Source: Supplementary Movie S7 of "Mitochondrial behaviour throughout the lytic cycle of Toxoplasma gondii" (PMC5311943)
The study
The authors describe the shape and position of the single mitochondrion of the parasite Toxoplasma gondii (tachyzoite stage) inside and outside host cells, using fluorescence and electron microscopy, and look for cell structures that could influence its position.

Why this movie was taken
It follows two living tachyzoites inside a host cell (cultures are grown in human foreskin fibroblasts), with no treatment described, using frequent time points. TGME49_215430 (green) marks the periphery of the mitochondrion; IMC3 (magenta) marks the inner membrane complex, flattened membrane sacs under the parasite's plasma membrane, part of its pellicle. The left panel is the merge; the right is a greyscale panel that appears to be the mitochondrial channel alone (not labelled in the file). The host cell is not labelled. Images were taken every 10 s; the file has 85 frames, with no printed clock or scale bar.

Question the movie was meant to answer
How do the shape of the mitochondrion and its position relative to the inner membrane complex behave over time in intracellular parasites?

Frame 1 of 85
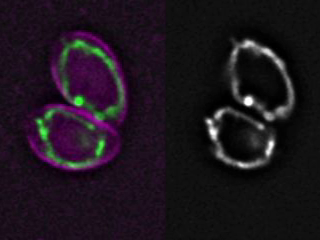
Two tachyzoites lie pressed together inside a host cell, most likely as sisters sharing one vacuole, since tachyzoites divide by building two daughters inside a mother. Each carries a single mitochondrion, which must supply the whole cell and be passed on at division. In intracellular parasites it is typically a lasso stretched around the cell edge, whereas in parasites outside host cells it often retracts from the pellicle. That difference implies regulated attachment, and later work identified proteins tethering the outer mitochondrial membrane to the inner membrane complex. Sampling every 10 s tests whether this arrangement is held fixed or constantly remodelled.

Both parasites now show the intracellular arrangement. The mitochondrion runs just beneath the IMC3-marked pellicle along much of the flanks, but stands away from it at some ends, suggesting that contact is regional. The upper parasite's mitochondrion forms a nearly continuous ring with a compact, bright swelling, perhaps a knob or a fold seen end-on. The lower one's ring has breaks, which could be real openings or stretches leaving the focal plane. Neither parasite contains internal IMC3-labelled daughter buds, so neither appears to be visibly budding. Which ends are apical cannot be told from these markers alone.

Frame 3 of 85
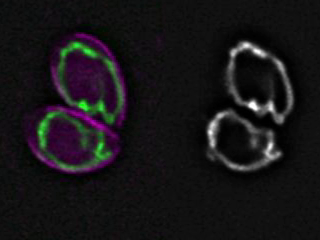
Within 20 s, both mitochondria reshape at the ends of the parasites while their flanks stay beside the pellicle. In the upper parasite, the stretch facing its neighbour first smooths into an arc, then buckles inward and sends a narrow loop toward the nearby tip. In the lower one, a short spur now reaches toward the tapered end. The IMC3 outlines barely change, so the mitochondria are moving within a stable pellicle rather than being carried by cell deformation. This fits tethered flanks and freer ends. What pushes the free stretches is not shown; in other work, loss of myosin A or disruption of actin disturbs the lasso (PMC11486366), so a motor is a reasonable guess, as are passive cytoplasmic forces.

The main break in the lower ring closed within 10 s. As few fusion or fission proteins can be recognised in this parasite's genome (PMC7018656), the tubule more likely returned to focus than fused. The upper bright swelling stays in place but loses its round outline, so it may be a fold or a knob of changing shape.

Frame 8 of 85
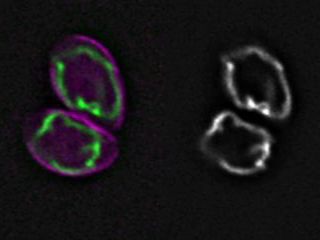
Both mitochondria keep remodelling at the parasite ends without any net shift: short projections appear and disappear within one or two 10 s samples, while the flank stretches stay beside a nearly unchanged IMC3 outline. The lower parasite's spur is gone 10 s later, and another reaches into the tapered end near the close of the interval, then also disappears. Such brief, reversible excursions suggest that free tubule is probing or being pushed around between more stable contacts, although movement out of focus could shorten their apparent lifetime.

At the lower parasite's opposite end, the ring separates, sends a branch inward, then regains a faint arc across the gap. That dim link favours a tubule bending through the focal plane over cutting and rejoining.

In the upper parasite, the bright swelling persists in nearly the same place, as expected of a lasting fold or knob rather than a momentary crossing. A tiny hollow ring emerges beside it; because the marker outlines the mitochondrion's periphery, this could be either a swollen segment or a tight loop.

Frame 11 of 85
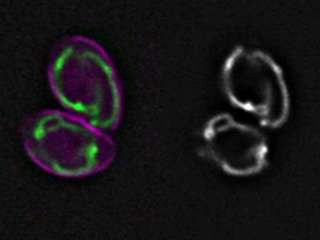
The free parts of both mitochondria fold into new shapes within 10 to 20 s, while the flank tubules hold their place beside a steady pellicle. This strengthens the idea of firm contacts along the sides and loose tubule at the ends.

In the lower parasite, the ring first closes, then opens at the blunter end. By the last sample, a branch there forms a small closed loop ending in a bright knob. The tubule may have doubled back on itself, or a segment may have widened, since the marker outlines only the periphery. True branching is possible but unproven.

In the upper parasite, the flank tubule hooks into the narrow tip beside its sister and separates from the swelling, with a bright bead near the gap. The hollow ring outlasts several samples before blurring, so it was not a momentary crossing. A faint inner strand rising from it sharpens, suggesting that the mitochondrion continues above or below this plane. The gaps therefore need not be fission.

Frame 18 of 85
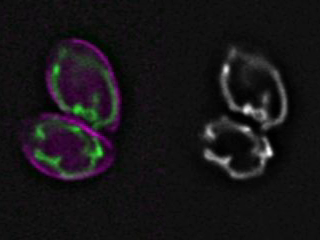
The flank attachment proves less permanent than I suggested: in the lower parasite, a flank stretch lies smoothly along the IMC3-marked pellicle for about 40 s, then within 10 s buckles inward and shows a short inward-pointing tip. IMC3 shows no matching dent, so the mitochondrion has moved away from a steady pellicle. Firm contact along the whole side now looks unlikely; sparse or reversible tethers, with slack tubule between them, fit better. A pull from inside or slack pushed from the ends could cause the buckle.

At that parasite's blunter end, the small loop collapses into a strand and bright knots. It therefore behaved as a transient fold or crossing, although a brief swelling is not excluded.

The upper parasite's hollow ring returns to sharp focus beside the swelling and persists to the end, making it a more durable feature than its sister's loop. Nearby, the flank tubule meets the ring, appears free-ended, then hooks back toward it, so this gap is also reversible and gives no evidence of lasting fission.

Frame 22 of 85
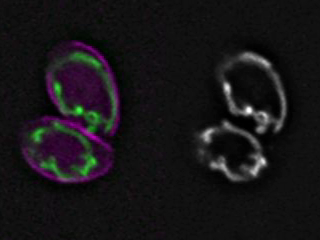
The lower parasite's mitochondrion is not confined to the cell edge. Within 10 s, a strand spans the parasite's interior from near the buckled flank to the tapered end, while tubule still lines the pellicle beyond it. By the next sample, only inward stumps remain. Two projections could have met briefly, but a strand tilting through the focal plane is simpler, and would explain the earlier inward tip as part of a longer strand leaving this plane.

In the upper parasite, the ring opens at the end away from its sister, leaving a bright bead on each side. Ten seconds later a faint arc bridges the gap, and the tubule there has drawn back from the tip. The beads are probably tubule turning out of plane and seen end-on; rapid cutting and rejoining is less likely.

The hollow ring persists, sending a stub toward the narrow tip that looks detached once, then reconnects as a knob. IMC3 stays steady, so all this is movement inside a fixed pellicle.

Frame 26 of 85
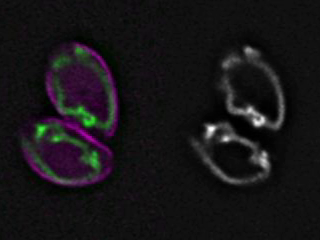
The lower parasite re-lays its buckled flank against the pellicle. The inward stumps are still there after 10 s but gone by 20 s, and by the last sample a smooth tubule follows the IMC3 outline from near the tapered end to the blunter end. Detachment there was therefore reversible. Meanwhile, the flank facing the sister bends inward, widening its gap from an almost unchanged IMC3 line. Release on one side and recovery on the other fit scattered contacts that let go and re-form, perhaps with slack passed around the loop, though the contacts themselves are not visible. At the blunter end, brief spurs give way to a gap beside a bright knob, possibly tubule leaving focus.

In the upper parasite, a projection reaches the pole away from its sister, then appears as a tiny ring and finally a blurred knob. The older hollow ring persists, loses its stub and is joined by the flank tubule at the narrow tip, further evidence against lasting fission there.

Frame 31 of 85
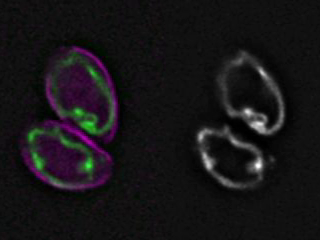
The lower parasite's mitochondrion twice appears broken and whole again at its blunter end within 50 s, which argues that these gaps are not lasting cuts. The first gap closes within 10 s, then an inward stub and a spur toward the sister appear. By 30 to 40 s, a bead lies apart beside the pellicle while the sister-facing tubule curls into a hook. At the last sample a smooth tubule passes through, with only a small spur near the bead's former position, so the bead was probably a fold crossing the focal plane rather than a severed fragment. The recently re-laid outer flank also ripples inward and partly smooths again under a steady IMC3 outline, supporting reversible contacts. A spur at the tapered end leaves faint, separate-looking signal, probably tubule out of plane.

In the upper parasite, the hollow ring breaks into spots, then reappears elongated beside a changing fold of tubule. It is a persistent site with a flexible shape, which favours coiled tubule over a rigid swelling. The far pole's ring closes, and a bright segment appears there, then farther down the flank; this may be moving material or changing focus.

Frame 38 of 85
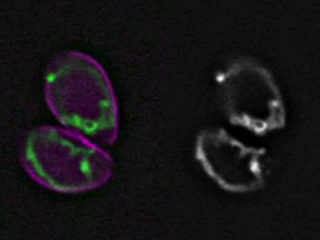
The upper parasite moves part of its mitochondrion in a sustained direction. A bright bead slides down the outer flank toward the sister-facing end, covering roughly a quarter to a third of the parasite's length in 60 s, then stalls over the last 10 s. From about 40 s, a second strand joins it to that end, enclosing a narrow slot beside the flank tubule. This ordered track favours a moving fold or branch over my earlier alternative of changing focus; motor pulling or a travelling bend could drive it. The far pole's tubule blurs, probably leaving focus, before a bright bead appears beside the IMC3-marked pellicle. The hollow ring persists.

In the lower parasite, the outer flank curls a short hook inward within 10 s, which straightens out by 30 s. The sister-facing tubule becomes strikingly straight away from the pellicle, with a short spur toward it, perhaps stretched between remaining contacts. It then curves, and within the last 10 s grows angular with side projections, as if tension were lost. The knob near the tapered end persists, while tipward projections from it are brief. IMC3 barely changes, so these remain internal movements.

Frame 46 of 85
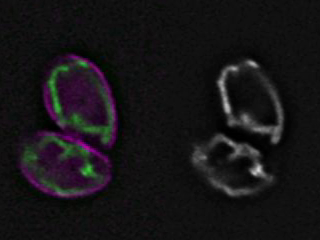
The upper parasite re-lays the whole flank opposite its recently moving fold. The bright bead there draws out into a rod within 10 s, then by 30 s a tubule runs down to the sister-facing end. Its free-looking upper end hooks inward, and only in the last 10 s does the tubule extend to the far pole, nearly closing the loop. It now cuts straight across inside the curved IMC3 line, as if taut between a few contacts. Meanwhile the long-lived hollow ring loses its lumen, leaving a knob, and the slot shrinks to a small ring and vanishes, leaving a stub in the narrow tip. Coiled slack may have been paid out along the loop, although tubule returning to focus could contribute.

In the lower parasite, the blunter end shows a clear gap at 20 to 30 s, between the outer flank and a bright knob on the sister-facing tubule. The gap closes by 40 s, as the outer flank dims and probably leaves focus, and the end then hooks and tangles. A long strand leaves the sister-facing tubule toward the interior and is mostly gone 10 s later. The knob near the tapered end persists, perhaps an anchored site.

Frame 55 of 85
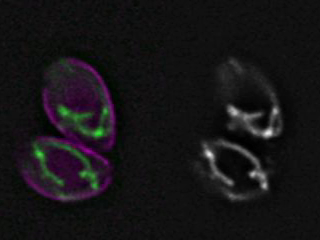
The upper parasite undoes the nearly complete loop it had just laid out. Its far pole opens within 10 s, and a bright bead moves down the outer flank for about 30 s, pauses for about another 30 s, then moves on toward the sister. As it resumes, a strand runs from it to the sister-facing end, enclosing a triangular gap that later narrows. This repeats the earlier route and direction, which favours directed transport or a travelling fold, and the pause suggests that the movement can be held up. The opposite flank shortens, folds into a small loop, briefly sends a thin straight strand poleward, then collapses toward the sister. The re-laid flank was therefore only transient. Faint poleward signal shows that some mitochondrion remains outside the focal plane, and patchy IMC3 there means retraction may be overstated.

The lower parasite's tangle smooths into an arc by 20 s. An inward strand then lengthens over about 30 s from the blunter end. It first coexists with the outer-flank tubule, so it is a branch or second limb, not simply detached flank; that flank later fades. The knob near the tapered end thins into a stub and beads, weakening the fixed-anchor idea.

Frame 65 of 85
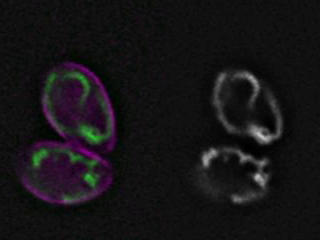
The upper parasite regains a lasso around most of its edge, confirming that its earlier collapse was temporary and probably partly tubule lying out of plane. Its folds first merge into a smooth arc at the sister-facing end, then compact by 50 s into a bright knot with a small lumen, where the old hollow ring was. At 70 s a third strand crosses the interior from the far pole toward this knot while both flanks are faintly visible, so the network is more than one flat loop. It vanishes within 10 s. By 100 s the inner flank lines the pellicle and an inward hook curls from the pole. The knot persists, so it did not simply unwind to supply this tubule; better-focused IMC3 at the pole suggests that refocusing contributed.

In the lower parasite, the inward limb kinks, then by 50 s disappears as an oval knot forms at the blunter end, as though it recoiled. The loop nearly closes by 80 s, but its outer flank fades again and the sister-facing tubule becomes angular, perhaps slackening between contacts.

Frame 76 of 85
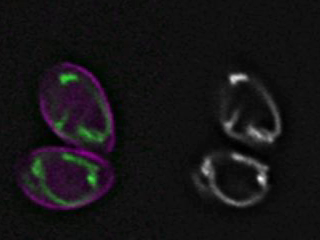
The lower parasite's mitochondrion re-forms a loop, but not against the whole pellicle. By 20 s a strand crosses the interior, cutting off the blunter end, where a knot is joined to the loop by short links. At 40 s this strand curls inward with a free-looking end, then by 60 s it rejoins through ladder-like links that later compact into beads. By 110 s it is a smooth curve, still well inside the IMC3 line at that end, with fainter tubule beyond. Tubule can therefore cross open cytoplasm. The links may be true branches or limbs overlapping in depth. The parasite also turns a few degrees against its sister, too slowly to cause these moves.

The upper parasite's inward hook lengthens within 10 s into a strand from the far pole to the sister-facing knot, again with both flanks visible, then vanishes in the next 10 s. A third limb therefore recurs there. The loop is nearly complete by 40 s. A bright bead again travels toward the sister, stalls for about 20 s and vanishes, strengthening the case for recurrent transport or travelling folds. The opposite flank blurs, probably partly leaving focus; a bright bar and an inward spur then appear at its ends. The sister-facing knot loses its lumen and becomes a bar with a faint parallel strand beside it, favouring folded tubule.

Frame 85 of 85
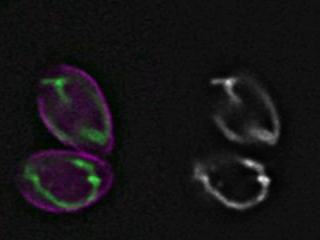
The movie ends with both parasites still holding a lasso-type mitochondrion, but the loops never settle. In the upper parasite, the far-pole bar sends out an inward stub within 10 s, making a three-way junction, straightens by 30 s into a rod reaching toward the pellicle, and joins the other flank in an arc at 60 s. By 90 s a three-way junction with an inward limb is back, near where the earlier crossing strands arose. Its return makes a genuine branch there more plausible, though overlap in depth remains possible. The sister-facing knot opens, arches inward, then compacts again, as folded tubule would. The flank leading to the narrow tip stays beside IMC3 throughout, probably the better-tethered side.

The lower loop closes around 50 s, then its sister-facing stretch fades while the blunter end tangles and shifts outward.

Both IMC3 outlines keep their size and no daughter buds are visible, so this remodelling accompanies neither visible budding nor lasting retraction. Regional, reversible contacts fit best; neither tethers nor forces are directly seen.

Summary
Each tachyzoite's single mitochondrion must supply the whole cell and be passed to both daughters. Both parasites hold it as a lasso near the IMC3-marked pellicle, but over 14 minutes its tubule is continually refolded. From 0 to 100 s, the flanks mostly stay beside IMC3 while the ends make short spurs and loops. At about 170 s, the lower parasite's flank buckles inward, and it lies against the pellicle again by 250 s. In the upper parasite, a bright bead travels along the outer flank toward the sister around 300–360 s, and similar runs follow. That parasite's far pole looks nearly empty at 540 s, but a lasso has returned by 640 s. By 750 s the lower loop curves well inside the pellicle at one end. At 840 s both loops look partial, with some tubule probably out of focus. The IMC3 outlines keep their size and no daughter buds appear; the lower parasite only turns slowly against its sister, by roughly 15–20° over the last nine minutes. The mitochondrion therefore moves within a stable shell. Regional, reversible tethering fits this, but tethers and forces are not seen.

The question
The movie answers this partly. Mitochondrial shape changes within 10 s, while the lasso plan recurs throughout. Position relative to the inner membrane complex is peripheral but not fixed, and it differs between regions. The upper parasite's outer flank stays close to the IMC3 line throughout, typically at about 4% of the parasite's length and never beyond about 7%, whereas its opposite flank often stands farther away or leaves focus. The lower parasite's sister-facing tubule bends away in frame 31, and an inward limb crosses its interior in frame 55. Frames 17–26 show flank release and recovery; frames 55–65 show the upper lasso recovering after apparent collapse. The movie shows proximity, not molecular contact. An apparently single focal plane makes gaps, ends and branches uncertain, and two parasites cannot establish how typical this is.

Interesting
1. Bright beads travel three times along the upper parasite's outer flank toward its sister (frames 29–37, 46–55 and 67–72), covering roughly 30% of the parasite's length per minute; the second run pauses for about 30 s midway. This could be motor-driven transport or a travelling fold. I am fairly confident of the motion, not its cause. Loss of myosin A or disruption of actin disturbs the lasso in other work (PMC11486366), so fast volumetric imaging during acute actin or myosin disruption, and separately microtubule disruption, would test it.

2. The upper parasite's sister-facing end repeatedly forms a hollow ring or knot (frames 11, 31 and around 60). It could be a preferred folding site, a swelling, or tubule held near another organelle. Recurrence is clear, identity is not. A matrix marker, apical and basal markers, and correlative electron microscopy would distinguish these.

3. Gaps and links come and go within 10–20 s. In the upper parasite, a third strand crosses from the far pole to the sister-facing knot twice (frames 62 and 66), and a three-way junction appears at that pole in frames 77–78 and 85. Focus changes are the likeliest cause of most gaps; real branching is possible, and rapid fission with rejoining is least supported, since spontaneous fission is not clearly seen in resting intracellular parasites (PMC6448817). Volumetric imaging would show whether the tubule is continuous, and photoactivating a matrix protein would test whether its contents are.

